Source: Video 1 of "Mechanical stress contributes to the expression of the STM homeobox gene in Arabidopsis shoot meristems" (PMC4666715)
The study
The authors work on the shoot apical meristem of Arabidopsis, the growing tip that produces the aerial organs. They ask whether mechanical perturbations affect the activity of SHOOT MERISTEMLESS (STM), a homeobox gene that regulates meristem identity, and how this relates to tissue shape and the hormone auxin.

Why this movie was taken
It is one of the mechanical tests. A living meristem is squeezed as a whole in a microvice. Plants were grown in vitro on NPA, an auxin transport inhibitor, to give naked meristems without organs, then moved to NPA-free medium. They carry pSTM::CFP-N7, in which the STM promoter drives a CFP targeted to nuclei, so each bright spot is a nucleus and its brightness reports promoter activity. Confocal imaging, single panel; colour is signal intensity (Fire scale, from dark blue/purple, low, to yellow/white, high). There are 4 frames: the first is labelled "Before" (before compression) and the last "22h". Scale bar 20 µm.

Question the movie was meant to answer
Does the reporter signal differ before and after compression, and if so, when and where in the meristem?

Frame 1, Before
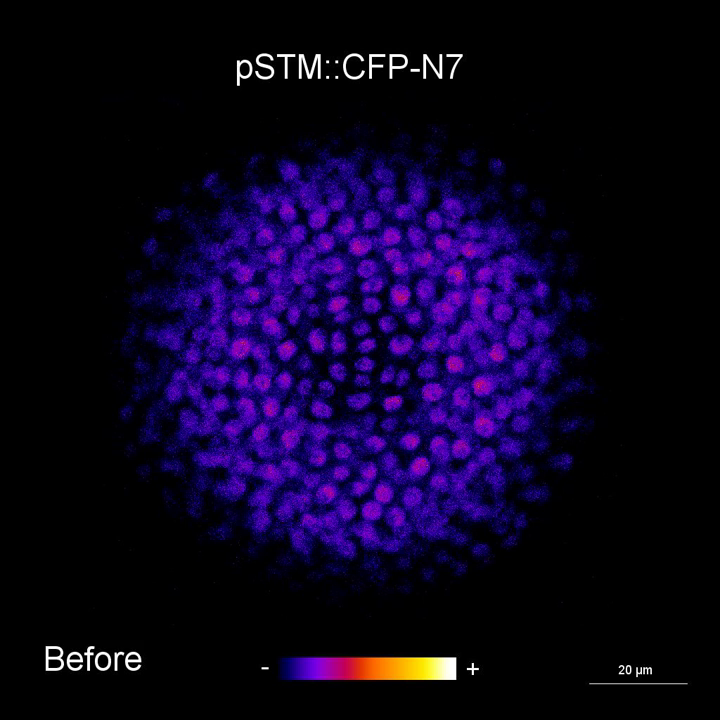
The shoot apical meristem is a dome of small dividing cells: slowly cycling stem cells at the summit renew the tissue, and their descendants move to the flanks, where auxin maxima normally trigger organs. STM, a KNOX homeodomain transcription factor, keeps these cells undifferentiated, partly by promoting cytokinin synthesis; it is typically shut down in incipient organs and strong in the boundary creases. Because NPA blocked auxin transport, this meristem has made no organs, and its roughly circular outline, nearly 100 µm across and free of bulges or creases, fits that naked state. The cells are bound by shared walls and pressurised by turgor, so squeezing the dome should alter wall stress throughout the tissue. The experiment asks whether the STM promoter responds.

Before compression, the promoter is active across the dome at a low to moderate level, with nuclear CFP in the lower part of the scale. Nuclei at the summit are somewhat smaller and weaker than many in the surrounding ring, and neighbours differ modestly, but no patch or boundary-like band stands out. The fading at the outer edge may partly reflect the dome curving away from the objective. CFP must be made and matured, and probably persists, so it will report promoter changes with a delay.

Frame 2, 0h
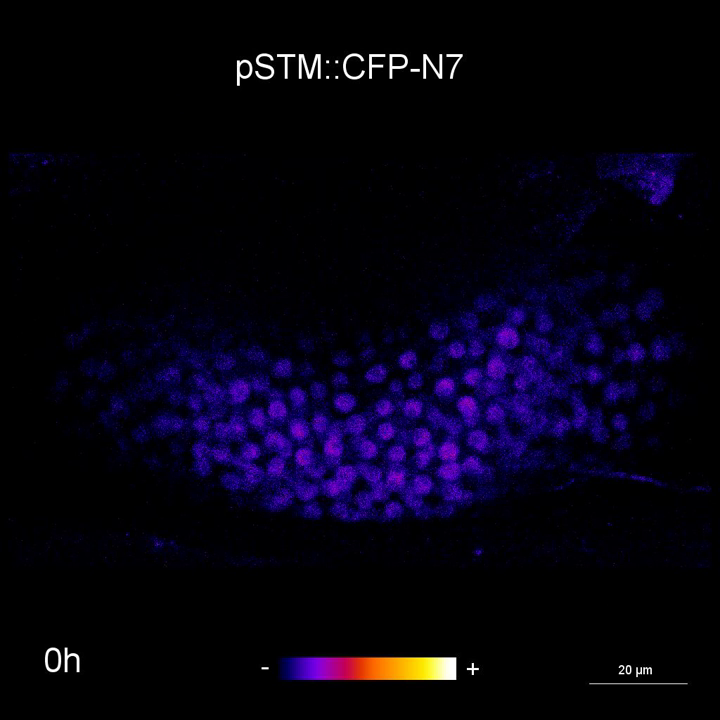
The microvice now holds the dome between its blades, and it appears as a narrow, bent ridge, but this outline is not the squeezed shape of the whole meristem. Nucleus-by-nucleus matching shows one flank of the same dome, turned by about 30°. The summit, with its small, well-spaced nuclei, lies at the concave edge, and the flank beyond it is almost dark, probably shaded or covered by a blade or overlying tissue. Across the visible flank cells keep their neighbours and are strained only modestly: spacing is nearly unchanged in the middle, roughly 8% shorter across the outermost rows and up to 17% longer toward one end. The tissue therefore yields mainly by spreading along the blades, as expected for turgid cells that resist loss of volume; movement in depth is not visible. Nuclei stay rounded, with no sign of widespread rupture. In other meristems, cortical microtubules realign with the direction of greatest applied stress [PMC2957402], so these cells may sense the squeeze too, though nothing here reports it.

The STM promoter shows no immediate induction. The best-lit nuclei carry about 80% of their earlier CFP signal, and the same nuclei fall to about 30% near the summit. A graded loss this quick is better explained by shading and tilt than by promoter shutdown followed by CFP decay. The well-lit part of the flank is the usable compressed baseline.

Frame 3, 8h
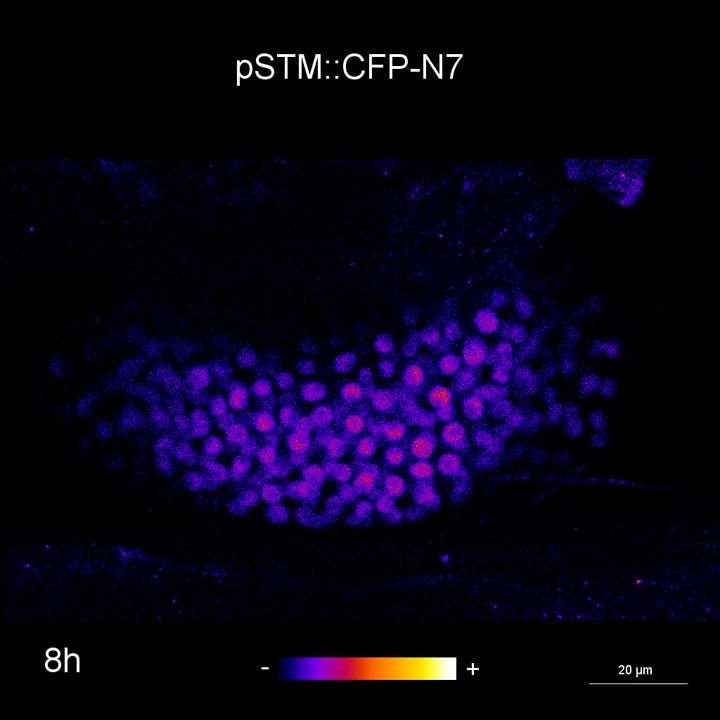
The squeezed cells have begun to accumulate more nuclear CFP, consistent with a modest rise in STM promoter activity. Followed individually, visible nuclei gain about a quarter on the displayed scale since 0h, bringing the brightest slightly above the level before compression. The gain is already graded along the flank: small toward one side, nearly 50% on the other side of the middle, while nuclei at the two ends are slightly dimmer or unchanged. No boundary-like band appears. A delay of hours fits transcription followed by CFP synthesis and maturation. Background tissue also brightens, by roughly 15% in a fragment beside the meristem, so part of the rise could be optical, but a uniform change would not raise the middle while the ends fade.

The compressed tissue has also expanded: matched nuclei are about 4% farther apart along the blades and 10% farther apart across them. Growth probably continues under compression, although relaxation or tilt could contribute. Expansion argues against CFP merely building up in cells that have stopped growing. Neighbours are retained and nuclei remain rounded, so the tissue appears intact. The summit still lies along the dim concave edge, so its response cannot yet be judged. Wall-stress sensing may be driving the promoter, but nothing here reports that link.

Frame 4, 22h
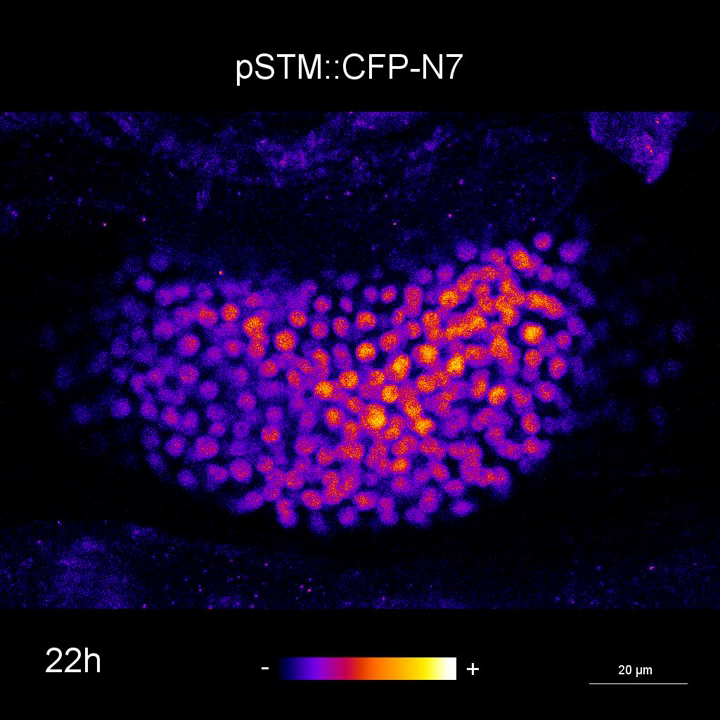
The meristem cells have now accumulated much more CFP, consistent with sustained STM promoter activation after the weak rise at 8h. Typical visible nuclei are nearly twice as bright on the displayed scale as at 8h, and the brightest tenth stands at more than twice the level before compression. The strongest nuclei lie on the visible flank and extend toward one end; the opposite end and margins rise less. The response is broad but graded, with no clear boundary-like crease. The fragment beside the meristem is brighter by about half, so optics may contribute, but neither that factor nor the faint haze accounts for the strongest nuclei.

The visible tissue has widened at mid-length from just over 30 to about 50 µm. Nuclei that can be matched since 8h have moved apart by about 18% along the blades and 13% across them, so growth probably supplies part of the widening. The rest is a band along the concave edge where nuclei hidden or very dim earlier are now exposed. The summit probably lies in this band; its well-spaced nuclei have brightened but remain weaker than those on the flank. Because growth dilutes CFP, the gain favours new synthesis. Altered wall stress is a plausible trigger, but auxin transport recovering after NPA removal could also change STM expression; without an uncompressed control, this movie cannot separate them.

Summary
The shoot meristem is a dome of dividing cells kept undifferentiated partly by STM. Shared walls and turgor bind these cells into a mechanical continuum, so squeezing the tissue should alter wall stress throughout it. Before compression, the round, organ-free dome had low to moderate STM promoter activity, weaker in the small nuclei at the summit than in the ring around it. At 0h the microvice left mainly one flank of this dome in clear view, with the summit at the concave edge of the visible ridge and the far side dark. Visible cells kept their neighbours and were only modestly strained, mostly spreading toward one end, and the best-lit nuclei kept about 80% of their signal. By 8h visible nuclei had gained about a quarter, most on one side of the middle. By 22h typical nuclei had nearly doubled again, strongest on the flank and toward one end, while the other end and the margins rose less. The visible tissue expanded throughout, probably through growth, and by 22h more nuclei were exposed along the concave edge. The delay fits transcription followed by CFP synthesis and maturation. Stress sensing is a plausible trigger, but neither stress nor its sensing was measured here.

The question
Yes, the reporter signal differs. The 0h frame shows no immediate increase, 8h a modest rise roughly back to or slightly above the level before compression, and 22h a strong rise to about twice that level in the brightest nuclei. The gain is broad within the visible tissue but graded, strongest on the flank and toward one end, without a boundary-like band. The movie answers when and where for the visible flank; the summit is poorly lit until 22h and much of the far side is never clearly seen. It answers only partly whether compression is the cause: there is one sample, no uncompressed control, and NPA had been removed. In a separate meristem with the same reporter, cells far from an ablation showed no sustained rise over 30 h, while cells near it brightened. This makes a general rise less likely but is no matched control. CFP also lags the promoter, so the true onset may precede 8h.

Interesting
1. The summit seems to stay weaker than the flank as the whole tissue brightens: by 22h the brightest nuclei lie roughly 10–40 µm from its estimated position. Stem cells may respond less, or shading may still dim them. Confidence is moderate for position, because the summit was followed into 0h but only extrapolated to 22h, and low for the cause. A CLV3 reporter with a constitutive nuclear marker would test this.

2. The response is lopsided along the flank, already at 8h and more so at 22h, although the starting dome was nearly even. Stress may be uneven in the squeezed tissue (one end was stretched most at 0h), or auxin may be recovering locally. I am fairly sure of the asymmetry, less so that optics contribute nothing. Three-dimensional quantification against a constitutive nuclear marker, with strain maps and an auxin reporter such as DII-VENUS, would help.

3. Neighbouring nuclei differ markedly at 22h, within a generally raised region. Cells may differ in threshold, cell-cycle stage or local wall stress, or lie at different depths. Confidence is moderate for the variation and low for its cause. Tracking individual cells with cell-cycle and membrane markers would separate these.

